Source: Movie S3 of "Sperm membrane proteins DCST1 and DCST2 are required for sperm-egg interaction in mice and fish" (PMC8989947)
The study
The authors make mice and zebrafish lacking the sperm membrane proteins DCST1 and/or DCST2, and test male fertility and how the sperm behave with eggs.

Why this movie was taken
It is the wild-type reference for a companion movie of dcst2 mutant sperm. Wild-type zebrafish sperm, labelled with MitoTracker Deep Red (a mitochondrial dye, shown in magenta), are added close to a wild-type egg held in an agarose mold. Sperm and egg are activated with water-based medium around the start of the recording. The egg is seen in grey transmitted light. The field includes the micropyle, a preformed funnel in the egg coat that is the site of sperm entry. Single panel, upright LSM800 microscope, 20x water-dipping objective. 75 frames; the printed clock runs from 0 to 187 s, so about 2.5 s per frame on average. Scale bar 50 µm.

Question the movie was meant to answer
Where do wild-type sperm go relative to the egg and its micropyle after they are added, and how do they behave there over time?

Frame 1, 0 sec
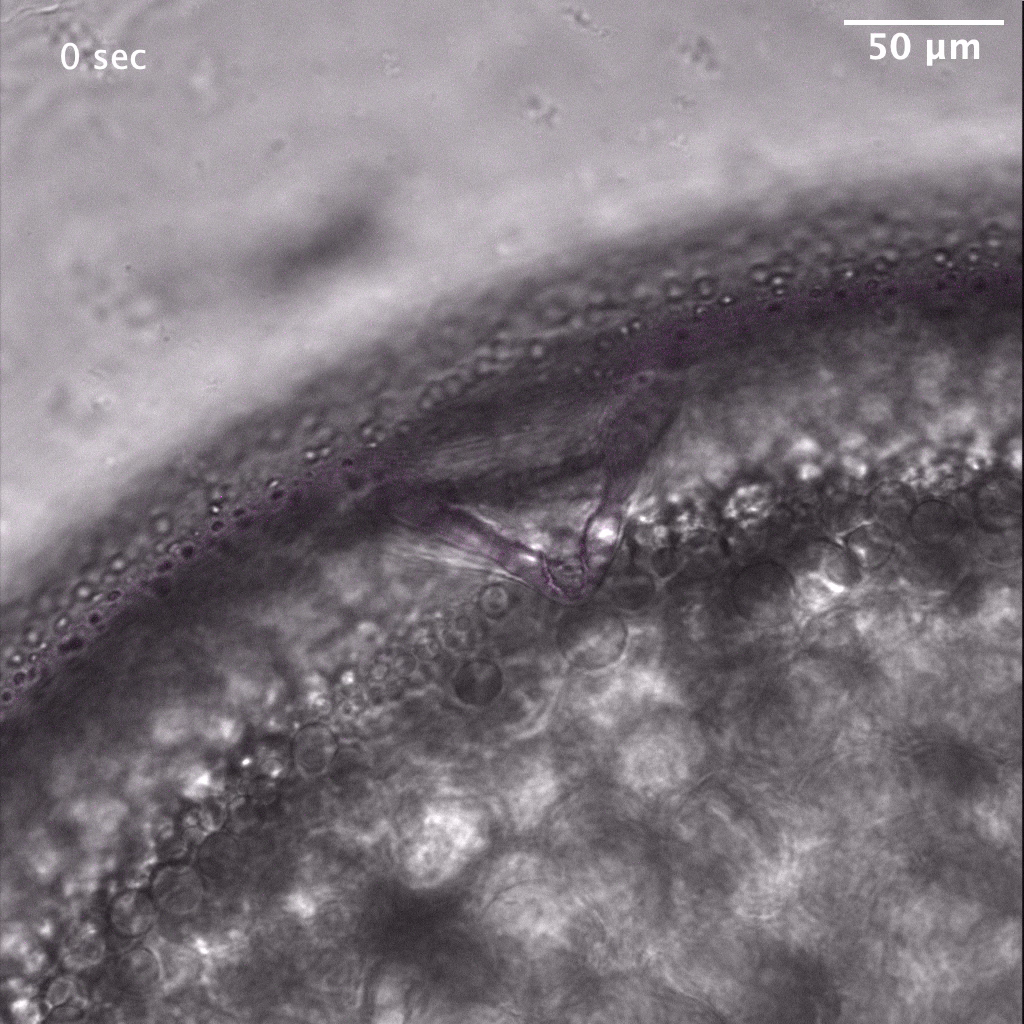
A zebrafish egg lies inside its chorion, a coat that sperm cannot normally cross except through the micropyle. Here the micropyle is cut nearly in profile: the chorion dips inward as a funnel roughly 80 µm across at its mouth, narrowing to a tip that meets or nearly meets the egg cortex. Round vesicles crowd the cytoplasm beneath it, probably cortical granules and yolk globules.

Fish sperm lack an acrosome, so this preformed channel takes the place of digesting a way through the coat. From other work, zebrafish sperm are immotile in seminal fluid, start swimming when water lowers osmolality, and tire within a minute or two. Water also activates the egg, which then releases its cortical granules and lifts the chorion, so sperm have only a short time to enter. This wild-type recording sets the reference for how sperm approach, enter the funnel and behave at the egg, steps at which loss of Dcst2 might matter.

At 0 s, no sperm are recognisable: MitoTracker shows no bright sperm-sized spots outside the egg or in the funnel. The weak, continuous signal along the chorion and funnel wall is probably autofluorescence or background dye. The funnel is open to view and apparently unoccupied, and whether the egg has begun activating cannot be judged from one frame.

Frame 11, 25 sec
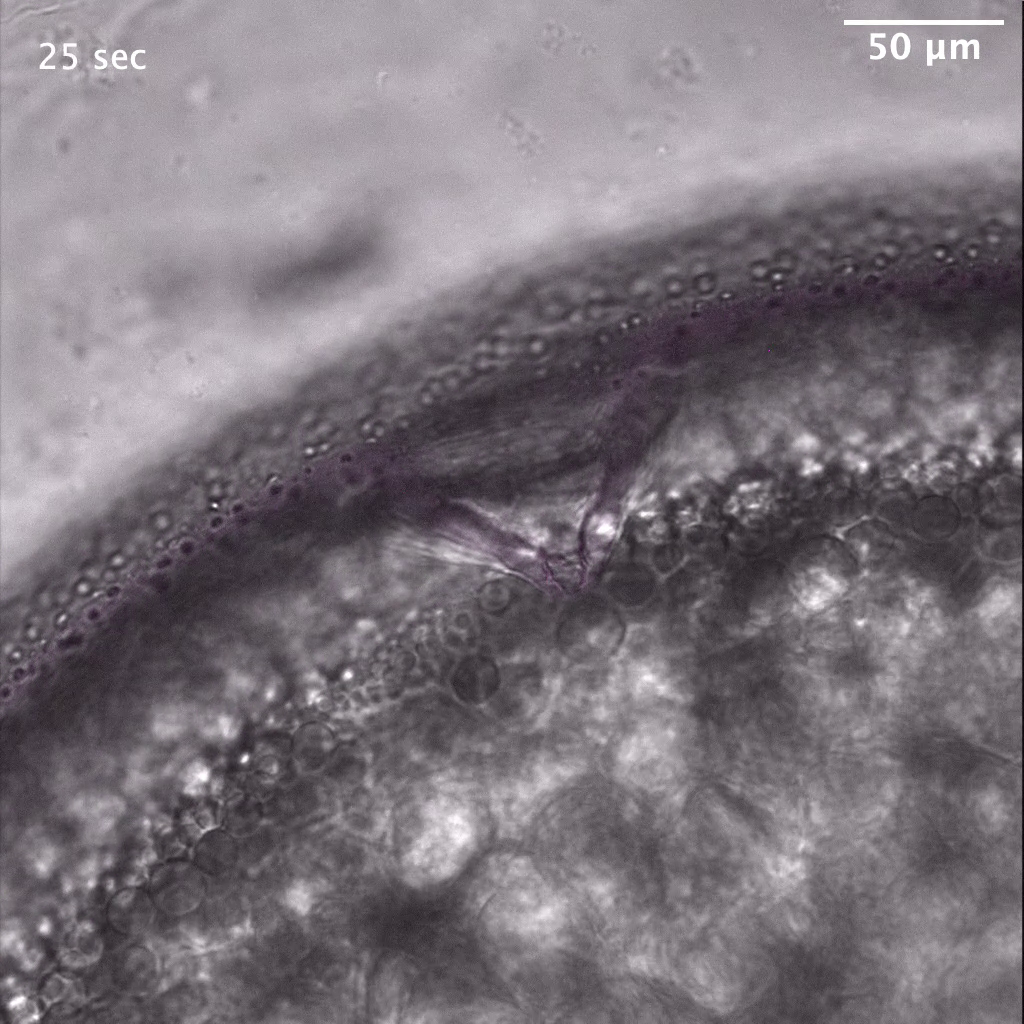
The egg has not yet visibly responded to water, and no sperm have reached it. Over 25 s the chorion keeps its position over the cortex, with no obvious widening of the space between them. The larger vesicles beneath the micropyle persist with only small shifts, so there is no sign of a wave of cortical granule release at this site. In other work, activated zebrafish eggs release these granules over the first few minutes, so the egg is either very early in activation or not yet exposed to enough water.

No sperm-sized MitoTracker spots appear outside the coat or in the funnel. The dye or autofluorescence along the chorion and funnel wall remains continuous rather than punctate, which argues against sperm attachment. The funnel tip changes early from a rounded outline to two converging walls, probably because the focal plane moved slightly rather than because the channel opened. The route to the egg therefore still appears unoccupied.

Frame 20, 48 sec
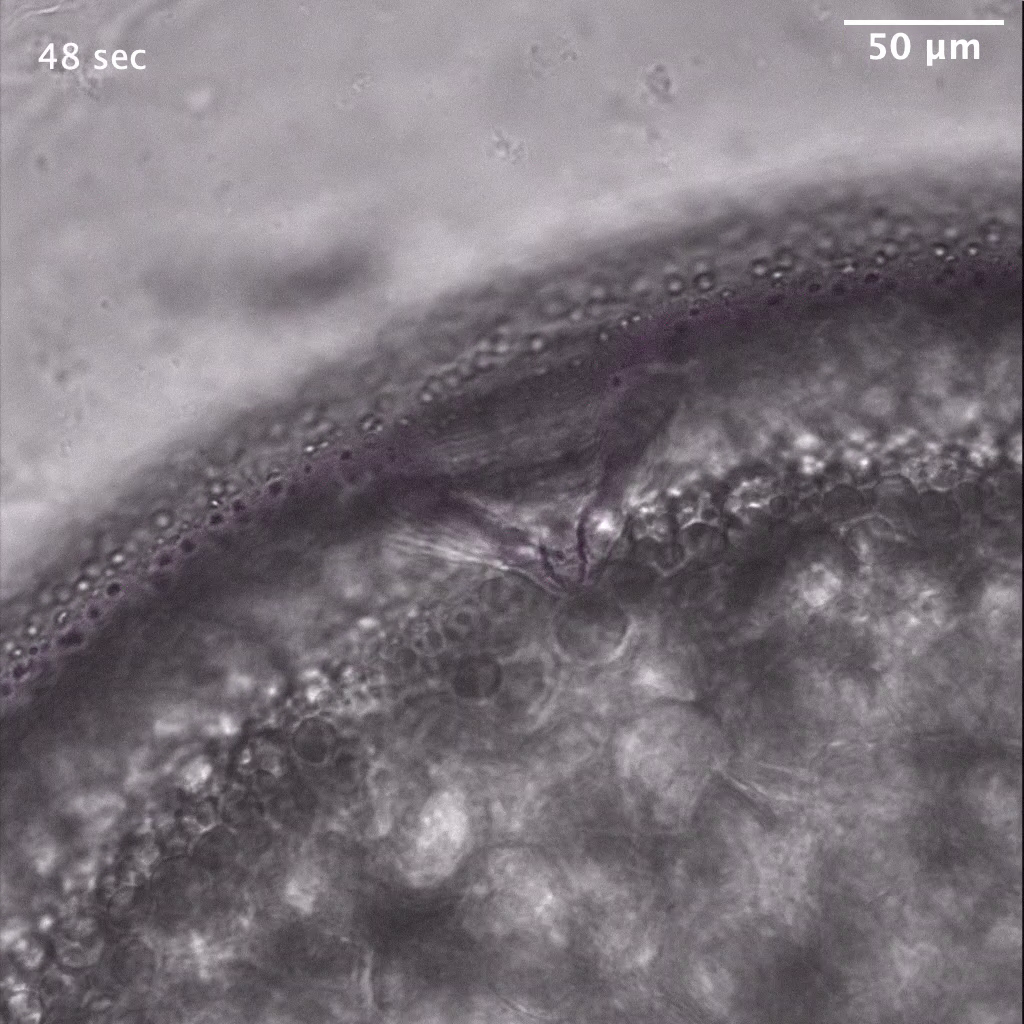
The egg still shows no visible activation and no sperm have arrived, so the micropyle remains an open but apparently unused channel almost 50 s into the recording. The chorion has not lifted measurably from the cortex, and the funnel tip still meets the egg surface. The larger vesicles beneath it persist; their outlines sharpen or fade gradually, as slight shifts in focus or slow cytoplasmic movement would cause, rather than disappearing one after another as in granule exocytosis.

MitoTracker still marks no separate sperm-sized spots in the water or funnel. Between 45 and 48 s, the egg loses contrast abruptly, by roughly a fifth. The likeliest cause is that sperm suspension or medium is now being added above the egg and disturbing the light path, because a similar loss precedes the first sperm in the companion mutant recording. The faint, even rise in the dye channel over the egg is too diffuse to report sperm and may come only from image compression. If sperm have been added, discrete mitochondrial spots should appear once they swim down to the coat.

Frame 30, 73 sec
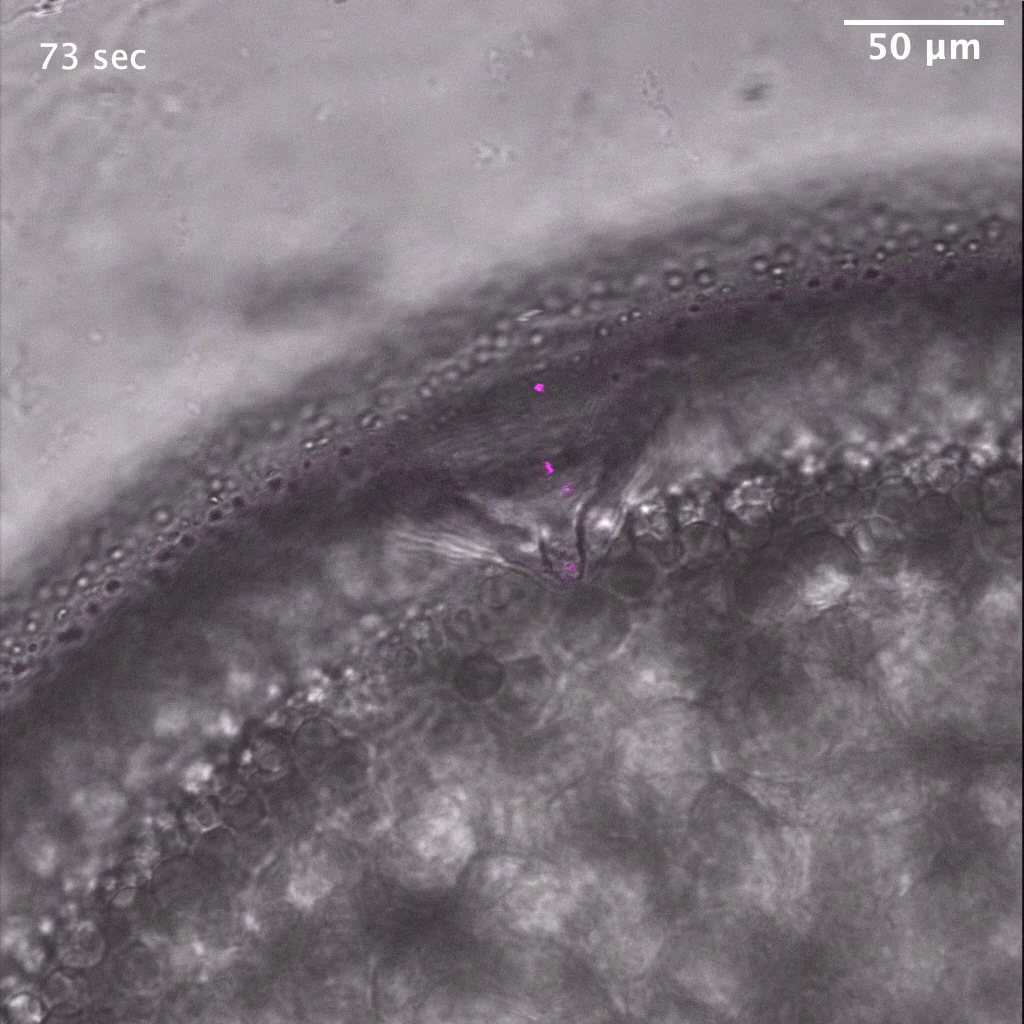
Wild-type sperm have now found the micropyle, and within about 8 s of the first sighting at least one is close to its inner end. At 65 s one bright MitoTracker spot lies at one side of the funnel mouth and a smaller one lies near the other side; both are gone at 68 s. By then a weaker spot is already inside the funnel, about 30 µm short of the tip, and it is still there at 70 s. By 73 s several spots lie roughly along the funnel axis: one in the mouth, a cluster deeper in, and a fainter one about 5 µm from the tip. Fast swimming during the laser scan could split one sperm into several spots, so the count is uncertain.

No bright spots have yet appeared on the chorion away from the funnel, but so few sperm have arrived that this cannot separate guided entry from chance. In other work, removing a glycoprotein from the zebrafish micropyle with trypsin lowers the number of sperm that reach and enter it (PMC12530800), so guidance is plausible. A spot near the tip shows access, not binding or fusion. The chorion has moved outward from the cortex by only about 1 µm since 48 s, too little to call lifting.

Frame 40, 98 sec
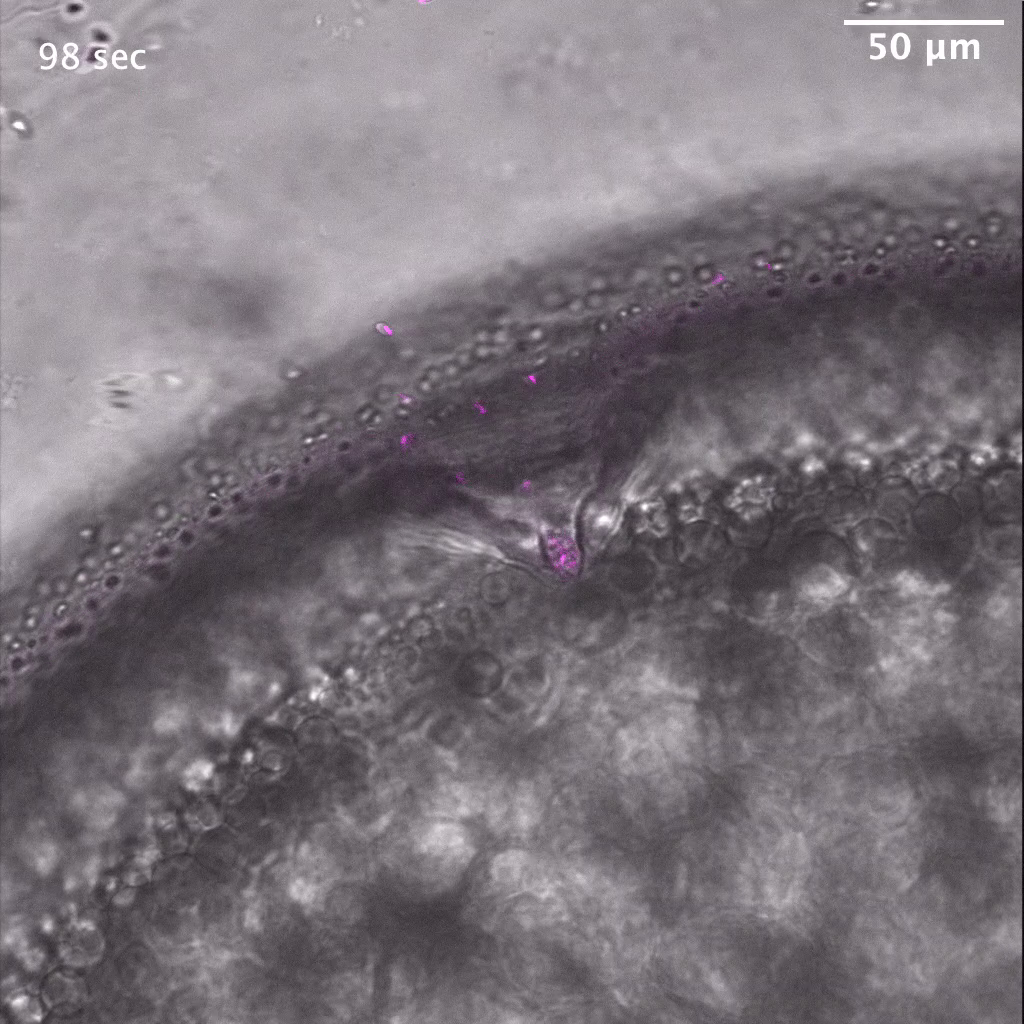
Wild-type sperm are now accumulating at the inner end of the micropyle. The faint MitoTracker spot there persists and grows, and by 98 s a speckled patch about 11 µm long and 9 µm wide fills the space between the funnel walls. This probably represents several sperm packed together and still moving during the scan, so they cannot be counted. In other work the zebrafish micropyle narrows to a canal of about 2.3 µm that admits one sperm head (PMC8762341), so sperm arriving together would be expected to crowd above it.

Most sperm elsewhere do not stay. Labelled cells appear on the chorion beside the funnel at 78 and 81 s and are gone by 86 s, while more pass through the water and several lie over the chorion and funnel mouth at 98 s. One weak spot is an exception: from 91 s it holds its place partway down the funnel, about 30 µm short of the tip. Retention is therefore strongest at the inner end but may not be confined to it. Guidance, simple trapping in a narrowing channel, or adhesion could each explain this.

No MitoTracker signal is evident inside the egg, so fusion is not shown. The chorion and funnel now lie about 2 µm further out from the cortex than at 48 s, a slow change that could be the first sign of lifting or partly a focus effect; the large vesicles remain.

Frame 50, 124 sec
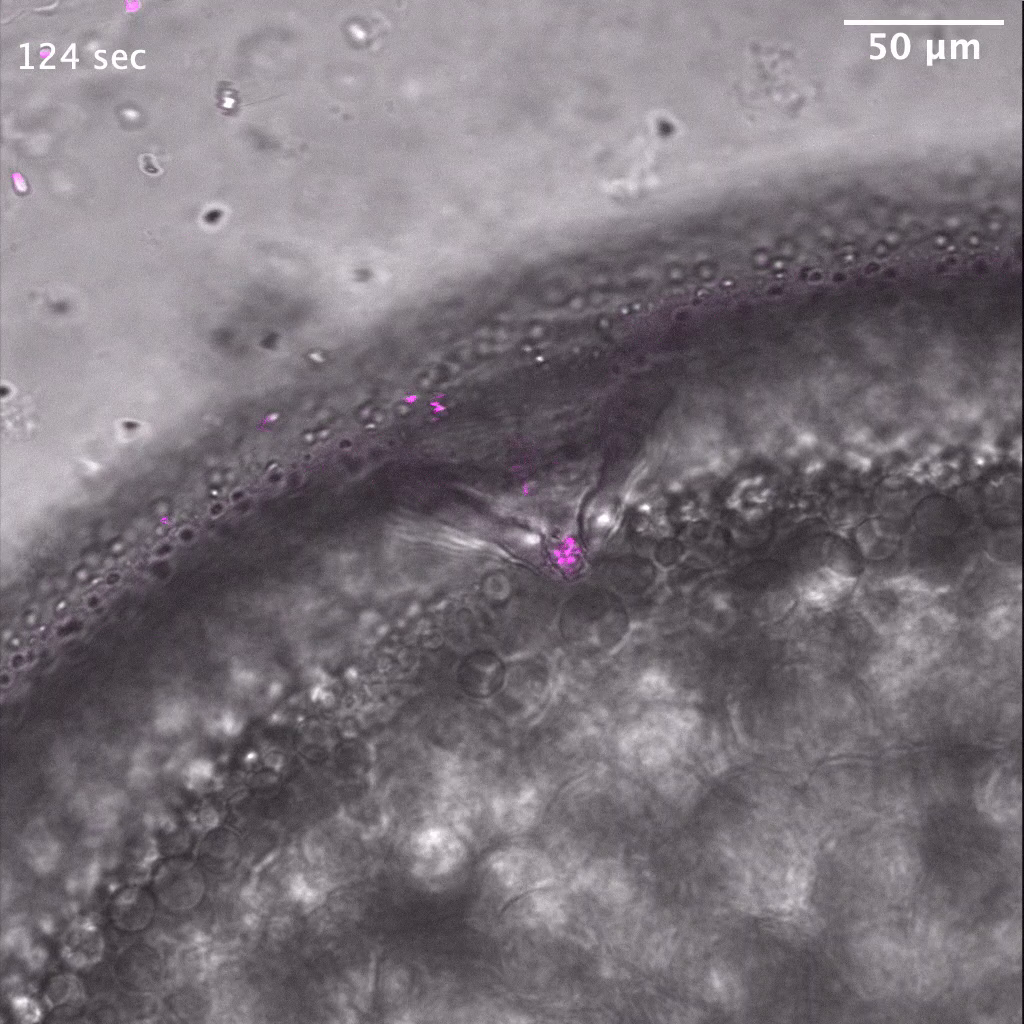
Wild-type sperm stay packed at the inner end of the micropyle and now seem to move less. From about 116 s the speckled MitoTracker patch there resolves into brighter, separate blobs, and by 124 s they form a tight cluster about 10 µm across. Slower sperm would smear less during the scan, as expected when motility fades or cells jam in the narrow channel. More sperm arriving or a small focus shift could also brighten it.

Labelled sperm keep crossing the chorion and funnel mouth, mostly in different places from frame to frame, but a few linger. One at the mouth holds its place from about 98 to 111 s, and the weak spot about 30 µm short of the tip has not moved along the funnel. If it is a sperm, the funnel wall can hold cells as well as the inner end.

No clear signal lies in the cytoplasm, so binding or fusion remains unproven. The chorion and funnel are now about 3 µm further out from the cortex than at 48 s, whereas they moved together with it before then. This fits slow early lifting of the coat, although the large vesicles beneath the tip show no obvious release and a focus change could contribute.

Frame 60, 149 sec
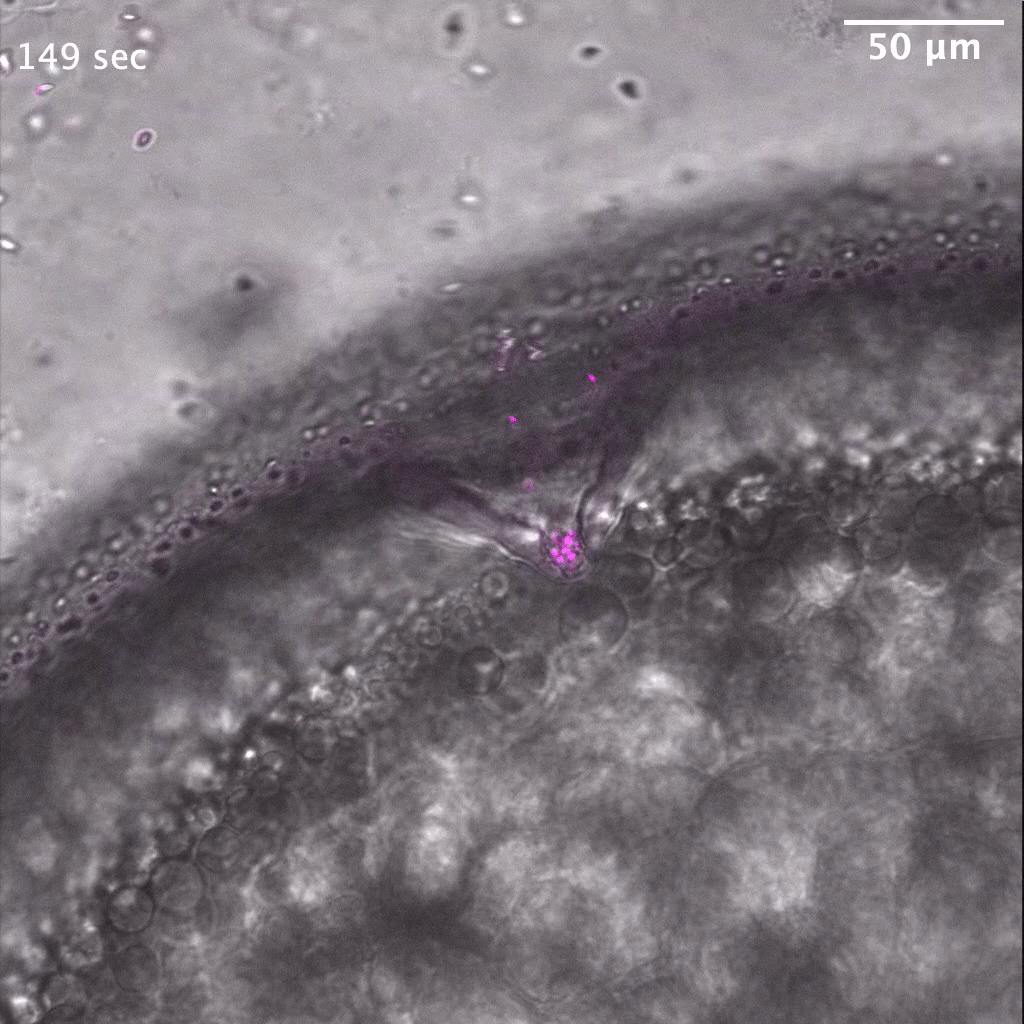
Sperm at the inner end of the micropyle have become almost still, and their number has probably grown. By 149 s their MitoTracker signal resolves into roughly seven or eight round spots, each probably the mitochondria of one sperm, in a cluster about 13 µm long and 11 µm wide. Its labelled area has risen by about a quarter since 124 s, mostly by 136 s. Meanwhile another sperm enters the funnel: a spot seen from 129 s comes within about 10 µm of the cluster at 134-136 s and then fades from view, so whether it joined is unclear. Sperm in the water still change position between frames, and some smear during the scan. A general loss of motility therefore explains the stillness less well than jamming in the narrow channel or adhesion, though flow could carry some of the outer cells.

A labelled pair, or one wriggling sperm imaged twice, shifts about 30 µm along the chorion toward the funnel mouth over the interval, so contact with the outer coat can last at least 25 s. The weak spot partway down the funnel also persists.

No labelled sperm is seen inside the cytoplasm, so fusion remains unproven. The outward shift of the chorion relative to the cortex has slowed, at about 3 µm, and the large vesicles beneath the tip remain, so any cortical response here is slight.

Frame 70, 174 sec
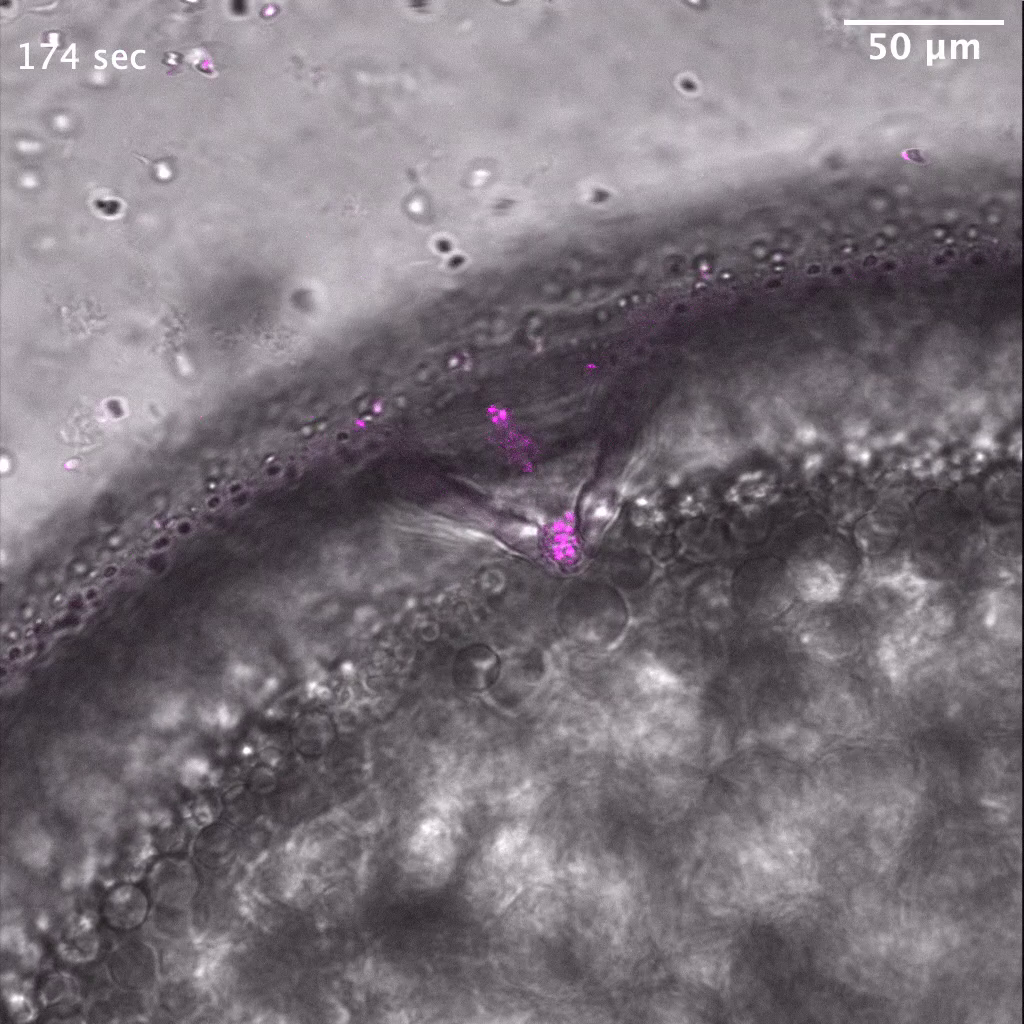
More wild-type sperm are being held in the micropyle, both at its inner end and, now, nearer its mouth. From about 154 s the packed inner cluster extends outward, reaching roughly 17 µm by 162 s and about the same length at 174 s. This fits late arrivals stacking behind sperm that already fill the narrow end, although cells shifting within the cluster could contribute.

A separate bright clump appears at the funnel mouth at 156 s, moves about 15 µm over the next 5 s, and from about 164 s holds nearly the same position, some 50 µm short of the tip. A fainter speckled patch then builds up deeper than the clump, and by 174 s it reaches the place where one weak spot has been held since 91 s. That spot has drifted with the chorion rather than with the egg, as a sperm stuck to the funnel wall would. Adhesion to the wall, fading motility or clumping could explain this outer group, while changing sperm positions in the water may partly reflect flow.

No labelled sperm is evident in the cytoplasm. The chorion now lies 3-4 µm further out from the cortex than at 48 s, and the large vesicles beneath the tip persist. Wild-type sperm gather and stay in the funnel, but contact with the egg membrane and fusion remain unproven.

